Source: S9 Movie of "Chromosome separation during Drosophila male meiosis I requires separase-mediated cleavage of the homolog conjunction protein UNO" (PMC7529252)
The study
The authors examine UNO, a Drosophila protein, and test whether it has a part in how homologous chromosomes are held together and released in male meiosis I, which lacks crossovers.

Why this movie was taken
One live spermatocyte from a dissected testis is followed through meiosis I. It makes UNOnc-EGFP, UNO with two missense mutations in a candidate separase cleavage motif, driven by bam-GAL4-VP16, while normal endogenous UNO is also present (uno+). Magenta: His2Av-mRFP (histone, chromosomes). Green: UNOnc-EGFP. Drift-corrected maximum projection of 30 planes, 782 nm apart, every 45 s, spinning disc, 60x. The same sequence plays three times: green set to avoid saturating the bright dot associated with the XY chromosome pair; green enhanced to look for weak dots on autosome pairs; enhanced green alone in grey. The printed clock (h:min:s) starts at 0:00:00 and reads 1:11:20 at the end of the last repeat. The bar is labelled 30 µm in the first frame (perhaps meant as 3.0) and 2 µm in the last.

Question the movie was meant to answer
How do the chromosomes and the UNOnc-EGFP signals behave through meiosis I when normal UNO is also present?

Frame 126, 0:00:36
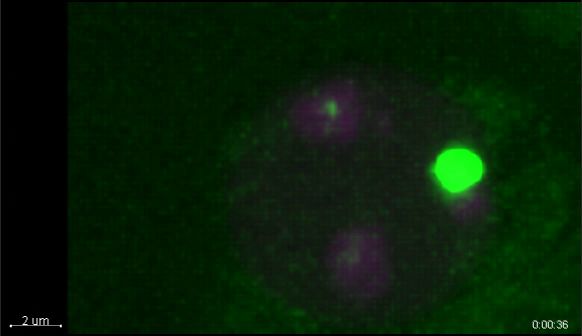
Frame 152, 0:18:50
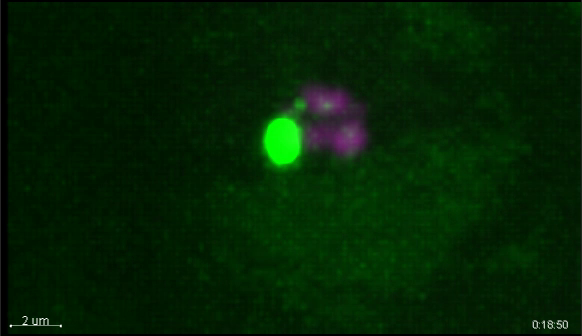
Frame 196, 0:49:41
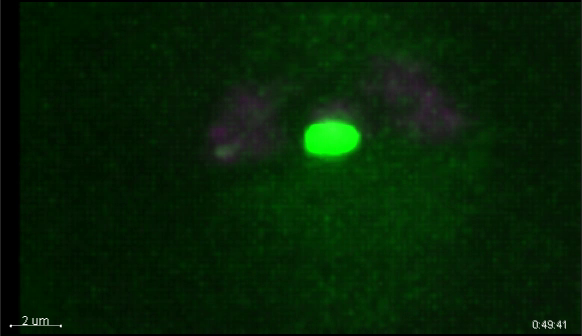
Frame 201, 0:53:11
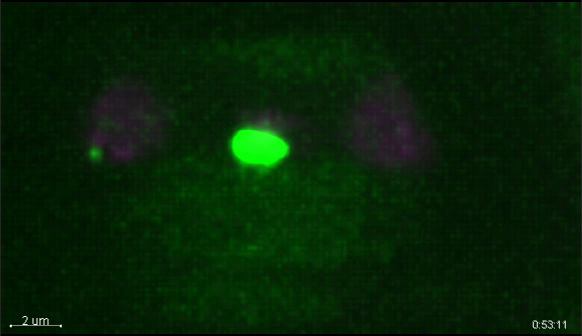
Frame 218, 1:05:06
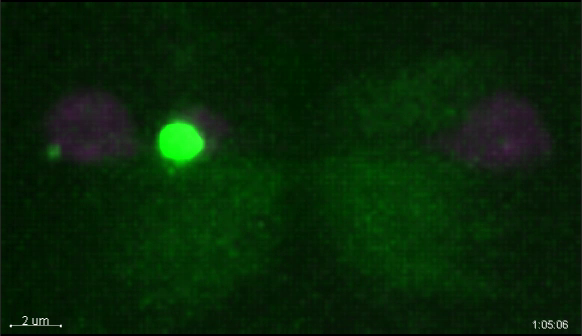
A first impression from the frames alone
Autosomal UNOnc patch splits into two unequal specks: one fades, the other travels poleward. Seen: a UNOnc patch spans the opening cleft, becomes two specks by about 0:43:21, one disappears near XY within a minute or two, and the other moves with the nearer set. Inference: if the patch is a loaded homolog link, the autosomes part by disassembling or tearing it, leaving the uncleavable protein on one partner instead of shared between both. This would mean mutant linker need not be destroyed for homologs to separate, provided cleavable UNO is also present. The fading speck could instead have moved under the saturated XY focus.

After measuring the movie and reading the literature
Two linker specks part as autosomes separate
In one fly cell, as chromosome pairs pull apart, a faint patch of uncleavable linker protein resolves into two specks, one fading and one riding to a pole; separate specks were already there earlier, so a torn link is not shown, and the paper already describes such dots stretching, weakening and persisting.

The test that would settle this, following tagged chromosomes in 3D, cannot be run here, and following the dots in 2D through metaphase failed beside the saturated XY focus. What follows rests on one event in one cell.

In this spermatocyte homologs are joined while normal UNO and a version that separase should not cut are both present. The first reader saw a faint autosomal patch of the uncuttable protein split at anaphase, one piece fading and the other going to a pole, and suggested a torn link with the protein left on one partner.

The event is in the pixels. The patch is elongated across the opening cleft at frames 309-310 and is two peaks at 311, both above all 39 background peaks measured. The weaker one is at background level one frame later. The other rides with the left chromosome set, overtakes its centre within about three minutes and remains visible to about the end of the movie. The colour and grey enhanced passes are the same recording.

That one link split is not shown. Twenty to thirty frames earlier there are already two or more separate dots, one on a large bivalent and one beside the main chromatin, which overlap and part repeatedly in the projection. The surviving speck shows no lasting loss of signal and ends ahead of its chromosomes. I therefore favour two dots on different bivalents, a weakening large-autosome dot and a surviving one, perhaps chromosome 4's; Fig 7E labels such a pair in another cell.

Several results go against this. The patch looks like one dot just before it resolves. In S10, the one other movie of this genotype, the chromosome 4 dot dims and becomes two specks, unlike the traveller, and a large-autosome dot does stretch, lose about three quarters of its signal and fragment. No clear chromosome 4 body is seen on the traveller, and XY-derived dots can also sit at the outer edge in S3. A torn link remains possible.

Without normal UNO (S7, S8) chromosomes bridge; with cleavable UNO (S3) the dots vanish.

The paper reports the main point: autosomes part, and their mutant dots stretch and weaken but do not disappear completely. It proposes partial cutting of an oligomer, a weaker site, or spindle pulling, and leaves the mechanism open. Later work finds two conjunction dots on about half of bivalents and shows that cutting UNO is sufficient for release. Which homolog keeps the residue is unreported in the passages read, and untested here. Real but ambiguous, and largely in print.

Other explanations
1. One homolog link torn or disassembled, most UNOnc staying on one partner (about 27%). For: patch spans the cleft at 309-310; in S10 (1 of 1) a large-autosome dot stretches and breaks into fading fragments. Against: several dots pre-existed; in S10 all large-autosome fragments faded, whereas here one speck stays as bright as the patch; the traveller ends at the leading edge. Untested: summed signal before and after, because the XY halo contaminates it.
2. Two dots of the same large bivalent, each going its own way (about 11%). For: about half of bivalents show two MNM-EGFP dots (PMC9359577). Against: nothing direct.
3. The fading speck passed under the XY focus or out of the projected stack (about 5% as the whole story; as the reason for the fading it cannot be excluded under any reading). For: its remnant at 312 is 17 px from the saturated edge. Against: an S10 dot weakens well away from XY.
4. Noise, compression or a splice (under 2%): peaks exceed all 39 background peaks; the traveller persists about 38 frames.

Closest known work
Nearest: PMC7529252 (source, opened): same movie and genotype; reports stretching, weakening and persistence of autosomal UNOnc dots while autosomes separate. Left over as new: only the possible one-sided inheritance of the residue, seen in 1 cell and not established.
PMC9767379 (opened by passages): SNM-UNO-MNM form multimers; cleaving UNO with TEV suffices to release conjunction. Fits a mixed multimer dissolved by cutting some subunits; no such split in the passages read.
PMC9359577 (opened by passages): about half of bivalents show two MNM-EGFP dots, so two specks need not be one torn link; different protein.
PMC7529219 (opened by passages): perspective on the source paper; nothing on the split in the passages read.
PMC4847790 (not opened, search abstract only): separase needed for homolog disjunction.

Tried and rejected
Two passes as independent evidence: rejected, same recording. Do the two specks add up to the patch? Box sums 16297, 12840, 11394, 13196 for frames 308-311 include XY halo, so they cannot tell a split from an un-overlap. Following both dots through metaphase: failed (frames 286-298). Chr 4 body in pass 1: a faint small magenta nub near the isolated dot around frames 29-33, no clear body on the traveller in 66-69; not decisive and, if anything, against chr 4. Undimmed traveller as a chr 4 signature: not supported by S10, where the chr 4 dot dims.

